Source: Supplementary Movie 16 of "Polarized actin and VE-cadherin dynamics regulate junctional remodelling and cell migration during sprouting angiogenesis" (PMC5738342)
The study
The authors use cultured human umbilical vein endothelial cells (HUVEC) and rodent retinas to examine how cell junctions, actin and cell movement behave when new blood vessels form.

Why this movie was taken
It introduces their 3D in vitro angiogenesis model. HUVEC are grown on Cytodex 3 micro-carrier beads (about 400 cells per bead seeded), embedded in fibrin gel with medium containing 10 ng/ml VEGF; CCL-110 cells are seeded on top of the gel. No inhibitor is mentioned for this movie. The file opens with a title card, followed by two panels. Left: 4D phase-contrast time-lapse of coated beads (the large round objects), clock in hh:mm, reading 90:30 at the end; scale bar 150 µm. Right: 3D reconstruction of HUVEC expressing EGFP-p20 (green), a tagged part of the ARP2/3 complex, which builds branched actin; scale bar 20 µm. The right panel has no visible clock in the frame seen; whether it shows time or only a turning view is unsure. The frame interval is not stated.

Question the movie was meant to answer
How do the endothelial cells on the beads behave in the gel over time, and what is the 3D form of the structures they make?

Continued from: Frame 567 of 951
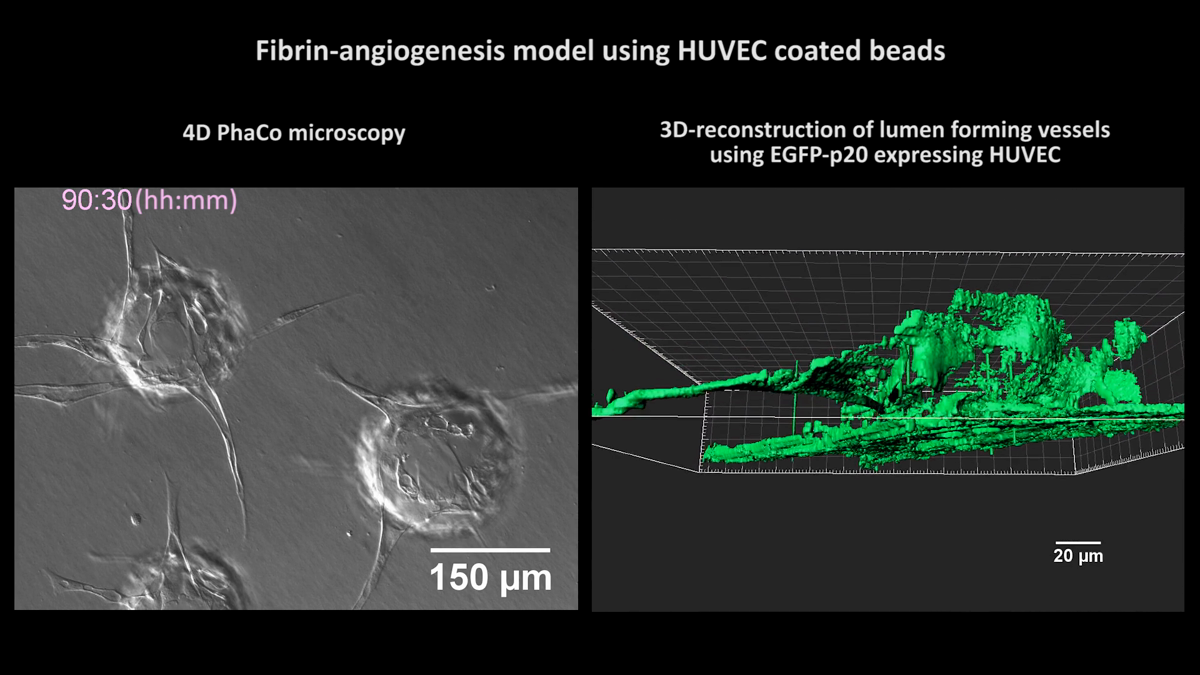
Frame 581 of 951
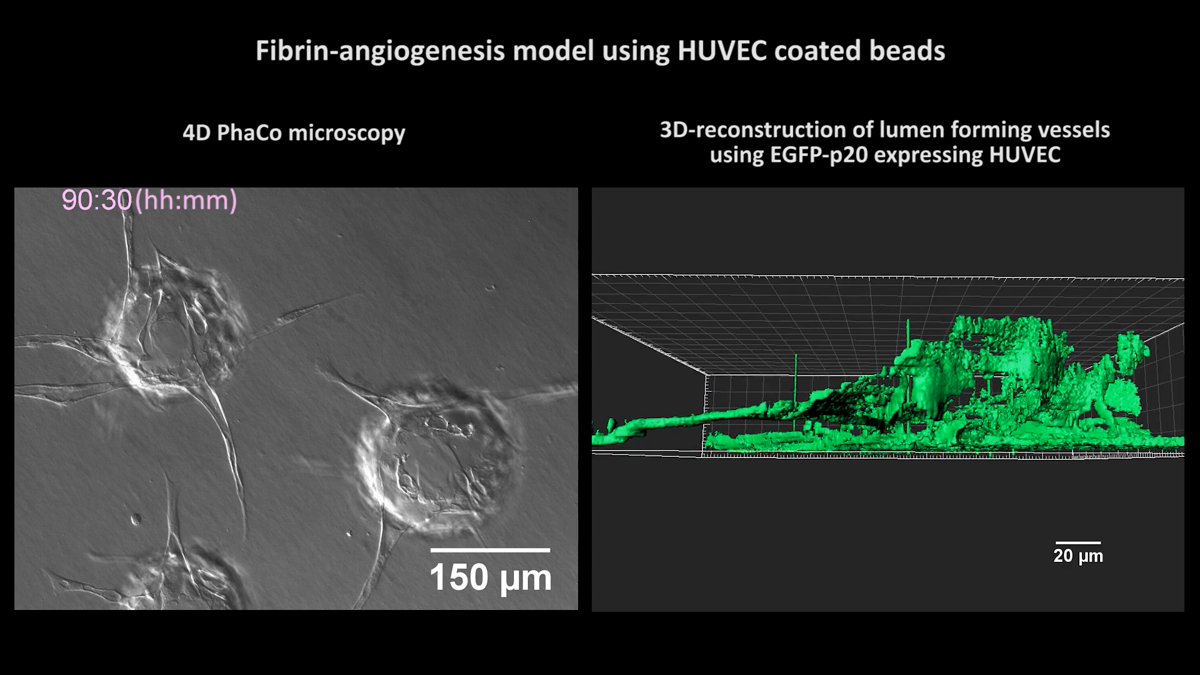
The endothelial cells show no new behaviour: the bead recording stays at 90:30, and the fixed p20 structure turns the last few degrees to edge-on. The sheet now collapses into a band under about 10 µm deep, so my 15 µm figure still included some tilt. That depth fits one or two layers of strongly flattened endothelial cells.

The sheet also lies straight along the bottom face of the imaged volume. Its flatness may therefore come from cells spread on a stiff surface below the gel, or from the stack ending there and cutting through a deeper wall, so it is weaker evidence for a vessel floor than I suggested.

The arch rises about 60 µm and comes down as leg-like strands that seem to reach the sheet at the far end, which suits a roof over a wide space. However, the background still shows through the holes between them, so an enclosed lumen remains unproven.

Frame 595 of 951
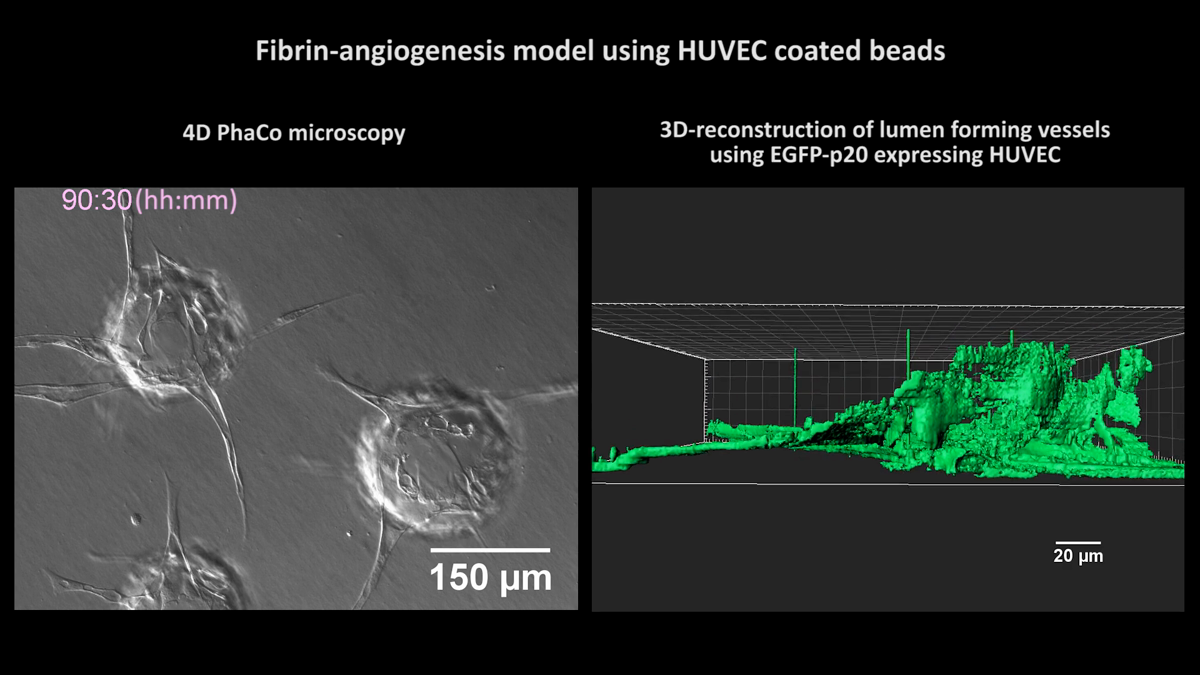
The endothelial cells show no new behaviour: the bead recording stays at 90:30, and the fixed p20 structure only turns through the edge-on view and slightly beyond.

As the view passes the bottom plane, the thin sheet's far end shifts from below the slender process to behind it. The two therefore lie at different depths, and much of their apparent meeting is overlap. The process reads as a separate extension from the arch, probably an elongated leading cell or sprout tip, though p20 shows neither cell identity nor borders.

Most of the gaps under the arch now look smaller because other cell surfaces line up behind them, so this is not evidence of a closing wall. The rough foot of the arch still reaches the base, and the small arched recess there persists, which supports real attachment at that point. My case for a roof and floor around one wide lumen therefore rests on few contacts and remains unproven.

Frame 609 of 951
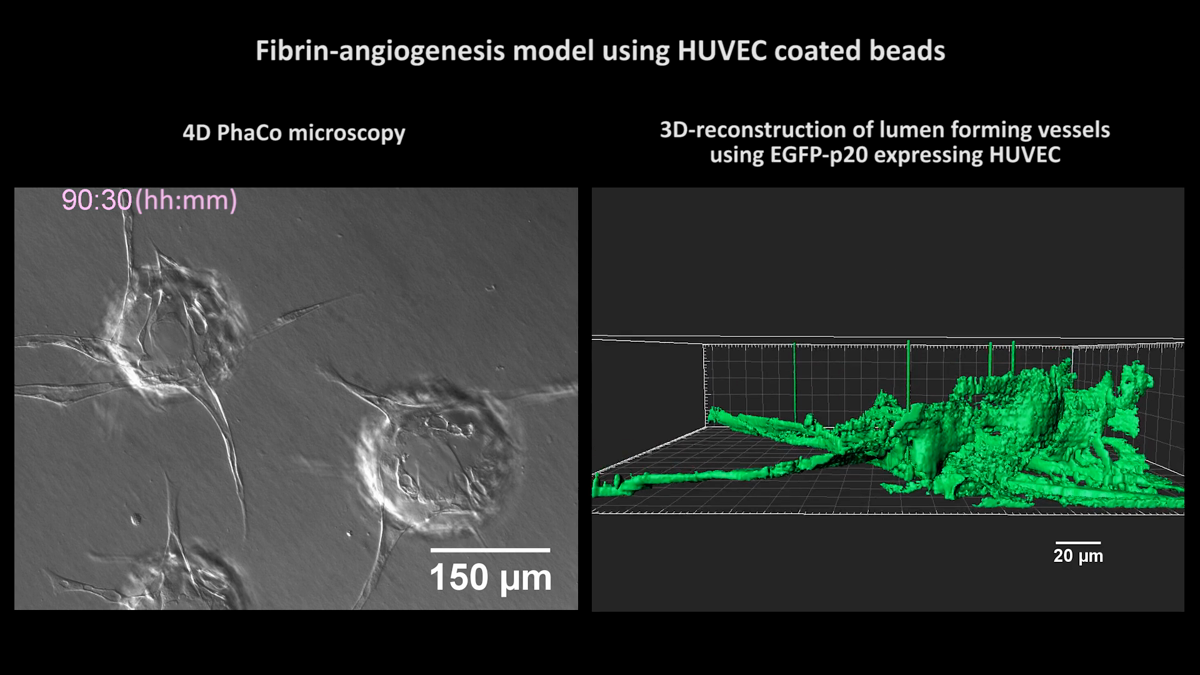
The endothelial cells show no new behaviour: the bead recording stays at 90:30, and the fixed p20 structure turns past edge-on, so its other face is now seen slightly from above.

At the narrow end, the cells split into two slender branches with open space between them. One is the process described before, which belongs to the arch; the other is the tapering end of the sheet, the slender extension of the opening view. It looks about 60 µm long here because it is foreshortened, and measured roughly 100 µm when seen face-on. It stops at the edge of the imaged volume, so its end may be a cut and not a sprout tip. The fork fits two leading cells, or two protrusions of one cell, invading along separate paths.

At the broad end, long strands fan out across the base, while upright struts still link them to the raised mass. The central outer face looks rough but fairly continuous, with rounded bulges that may be cell bodies. That suits a vessel wall, but gaps persist between the struts and no hollow interior is visible.

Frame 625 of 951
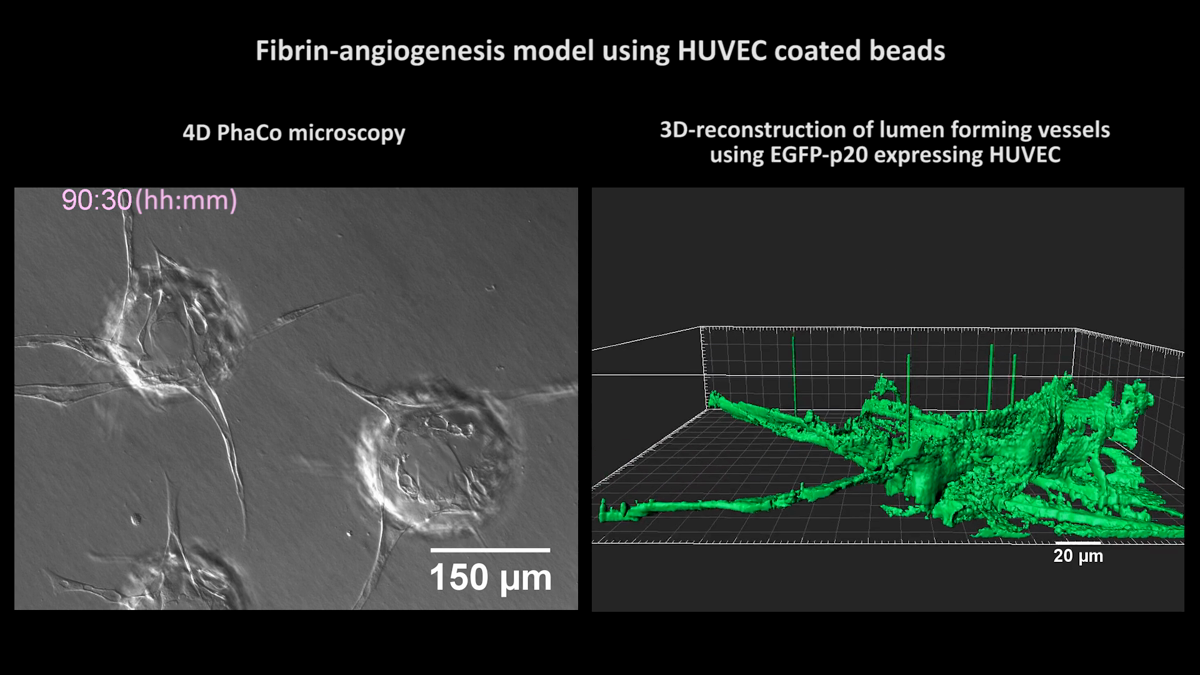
The endothelial cells show no new behaviour: the bead recording stays at 90:30, and the fixed p20 structure only turns further, so its outer face is now seen more from above.

The two branches at the narrow end separate more widely in this view, with bare floor between them, so the cells did invade the fibrin along diverging paths. The nearer branch, over 100 µm long, now shows its whole blunt end with a few short knobs. Those could be small protrusions of a leading cell, but they may be surface noise. The farther branch still stops at the volume's edge.

The central face rises as a steep, folded wall, with a pit about 7 µm wide that persists as the view turns. It may open into a space behind or be thin cytoplasm below the p20 threshold. At the broad end, rounded gaps between the struts and the basal strands widen with tilt. The cells there form an open lattice, so a hollow core behind the central wall remains possible but unproven.

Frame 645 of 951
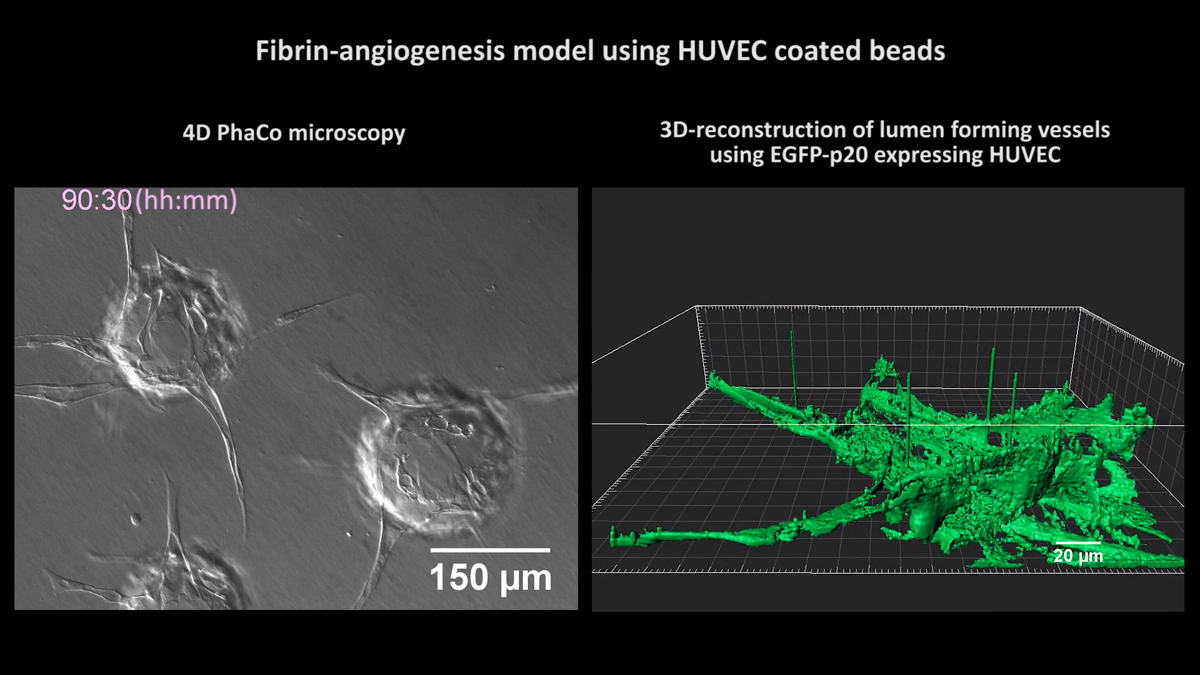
The endothelial cells show no new behaviour: the bead recording stays at 90:30, and the fixed p20 structure only turns further toward a view from above.

Looking over the front of the central mass now separates it into two ridges. The nearer branch runs into the front ridge, while the farther branch enters a perforated layer behind it; beyond that layer rises a rear crest with a small peak of its own. I was therefore wrong to read the central face as one tall wall, because its upper edge partly belonged to the surface behind. This suits separate strands of cells that merge side by side after invading along different paths, or two sides of a wide hollow vessel.

Dark openings several micrometres wide appear between the ridges. They suggest space inside the mass, as a lumen needs, but the layer over it is incomplete, through real gaps or cytoplasm below the p20 threshold. A large gap at the broad end narrows with tilt, so its size depends on the viewing angle. An enclosed lumen remains unproven.

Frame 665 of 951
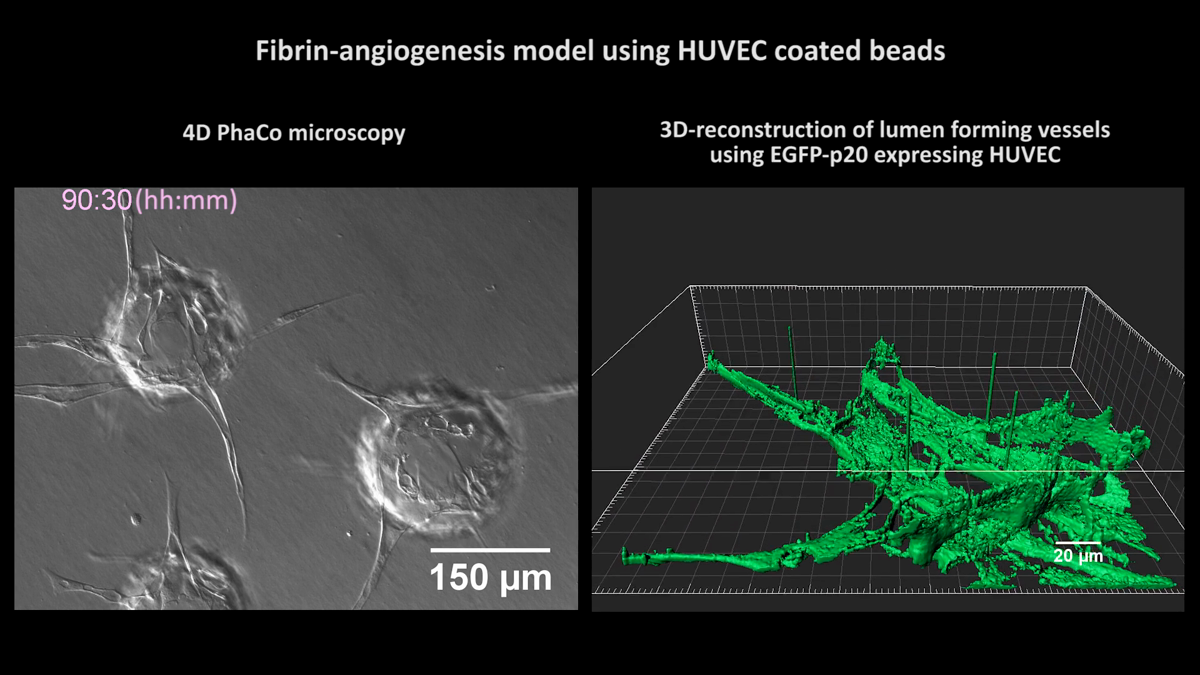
The endothelial cells show no new behaviour: the bead recording stays at 90:30, and the fixed p20 structure only turns further toward a view from above.

The turn opens a furrow between the front ridge and the rear layer, which supports two cell strands or walls running side by side over one solid mass. Where the two branches meet, a few thin, curved strands, each only a few micrometres wide, bridge the furrow. They could be cell processes keeping neighbouring strands in contact, or remnants of an incompletely labelled wall.

Deeper in the furrow, a smoother, elongated surface comes into view below the perforated rear layer. It may be the smooth face seen earlier from the other side, and its sheltered position would suit a lumen lining, but smoothness alone remains weak evidence. Toward the broad end, a gap between rear layer and front ridge widens and shows background through it, so the space there is open and an enclosed lumen remains unproven.

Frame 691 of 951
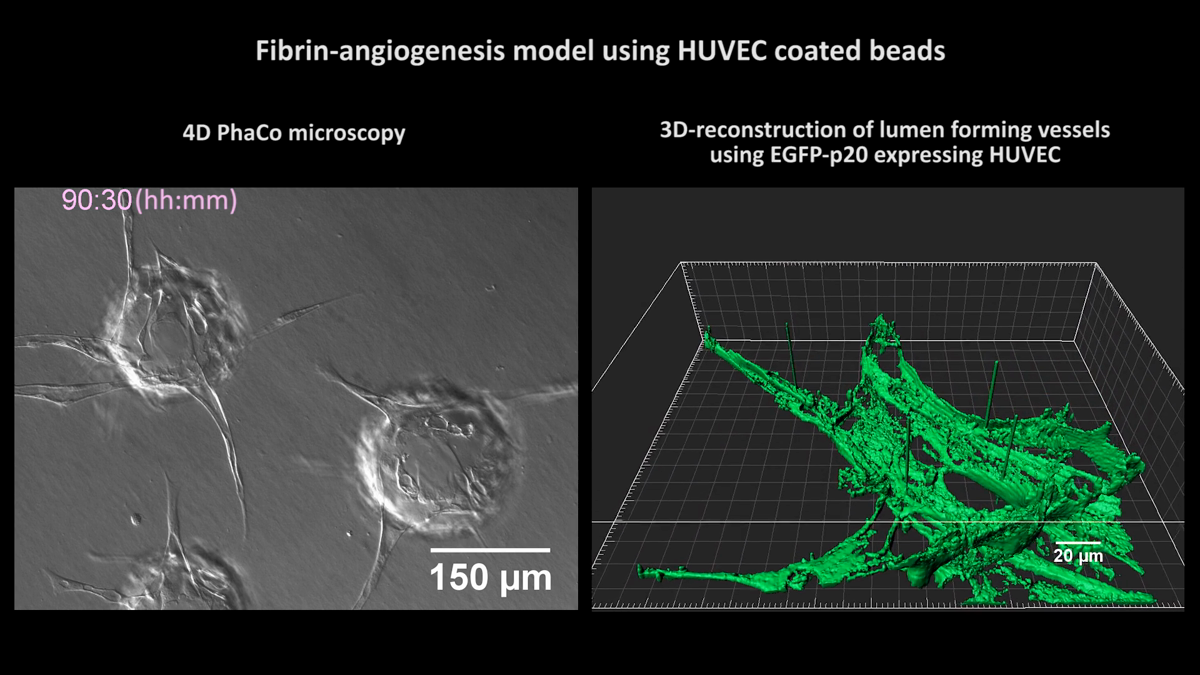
The endothelial cells show no new behaviour: the bead recording stays at 90:30, and the fixed p20 structure only turns further toward a view from above.

The furrow between the front ridge and the rear layer opens into an oval space about 30 µm long in this still-tilted view, flanked by a smooth, curved face of about 40 µm. That size and position fit the smooth face seen early in the turn, so it is probably the same surface. It faces a real hollow between two cell walls, which makes a lumen lining more plausible again. Yet the hollow is open toward us and shows background at one end, so it could equally be a mesh between strands that rejoin.

The rear crest now reads as a strand with its own pointed end, while the farther branch enters the perforated layer in front of it. At least three extensions therefore converge here, as in a branching network. An enclosed lumen remains unproven.

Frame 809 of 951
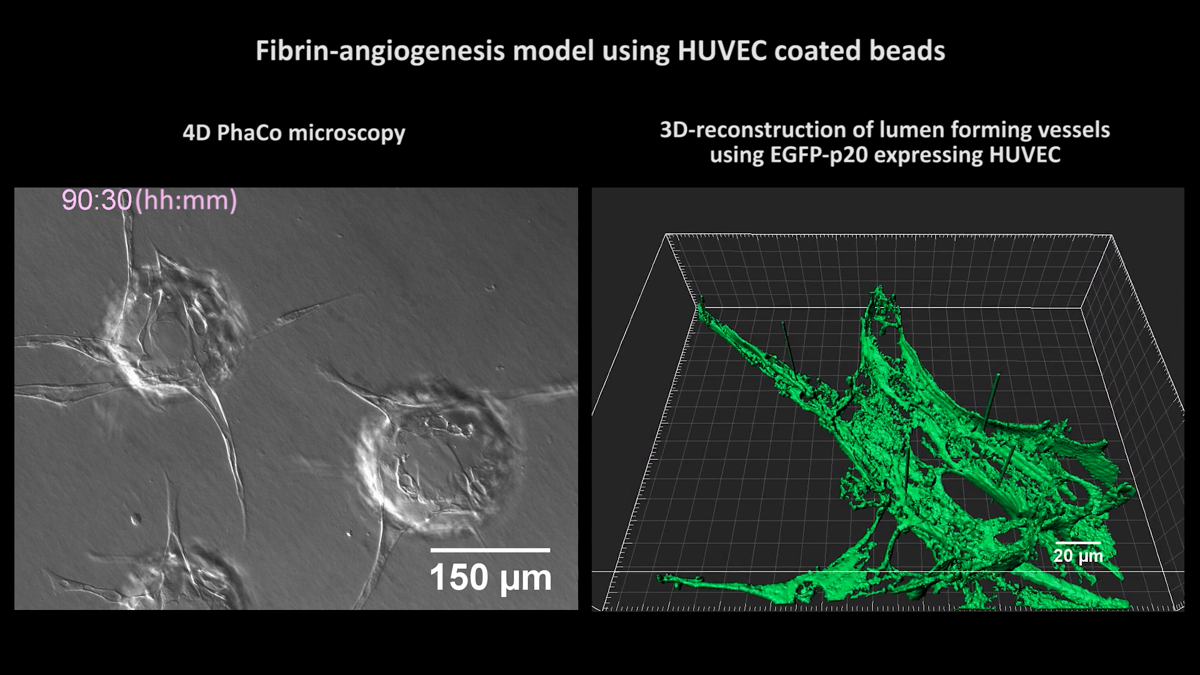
The endothelial cells show no new behaviour: the bead recording stays at 90:30, and the fixed p20 structure only tilts a little further toward a view from above.

The authors' arrows briefly mark two nearly parallel cell strands, one on each side of the oval space, both pointing toward the narrow end. They are unlabelled, but probably indicate two sprouts and their direction of growth, or the course of a lumen in each. That fits cells invading the fibrin along separate paths while staying linked at the broad end and by thin bridges.

From this steeper angle the oval space, still about 35–40 µm long, shows mostly background, with no floor of cells beneath it. I therefore now favour a mesh between two strands over the interior of one wide vessel, which also makes the smooth face beside it more likely the flank of a strand. Any lumen would more probably run inside each strand, but neither is shown in cross-section, so their hollowness remains unproven.

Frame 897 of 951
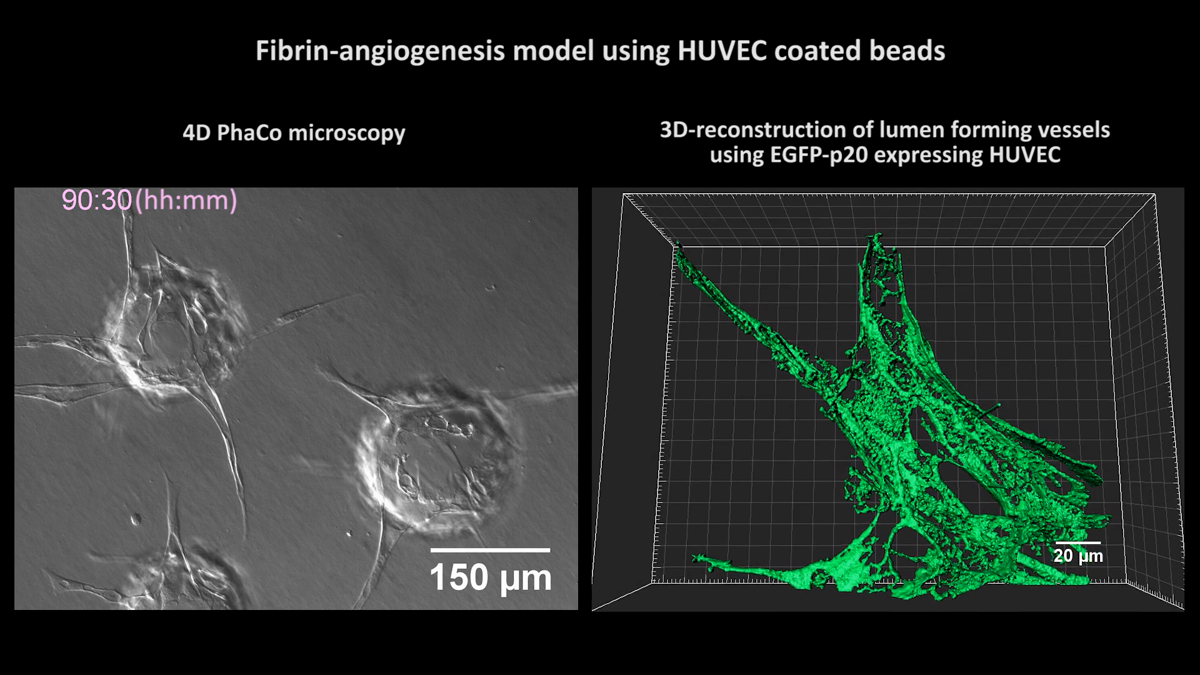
The endothelial cells show no new behaviour: the bead recording stays at 90:30, and the fixed p20 structure only turns until it is seen almost straight from above.

The oval space between the two strands now shows clear background through most of its length, which strengthens my reading of it as a mesh hole rather than a vessel interior. The best lumen candidate is instead the shorter branch with the pointed end, the strand that formed the rear crest, about 15–20 µm wide. Near the border of the imaged volume it appears as two side walls with a gap between, crossed by thin strands. That suits a hollow sprout with a thin or under-detected upper wall, but two neighbouring cells joined by bridges would look alike.

The slender process of the arch, the nearer branch of earlier views, now shows a flattened base tied to the main mass by thin curved strands around a rounded gap. It is probably a cell or branch keeping contact with the others while invading along its own path, and its tapered end lies inside the imaged volume, so it is more likely a true tip than a cut. No enclosed lumen is shown.

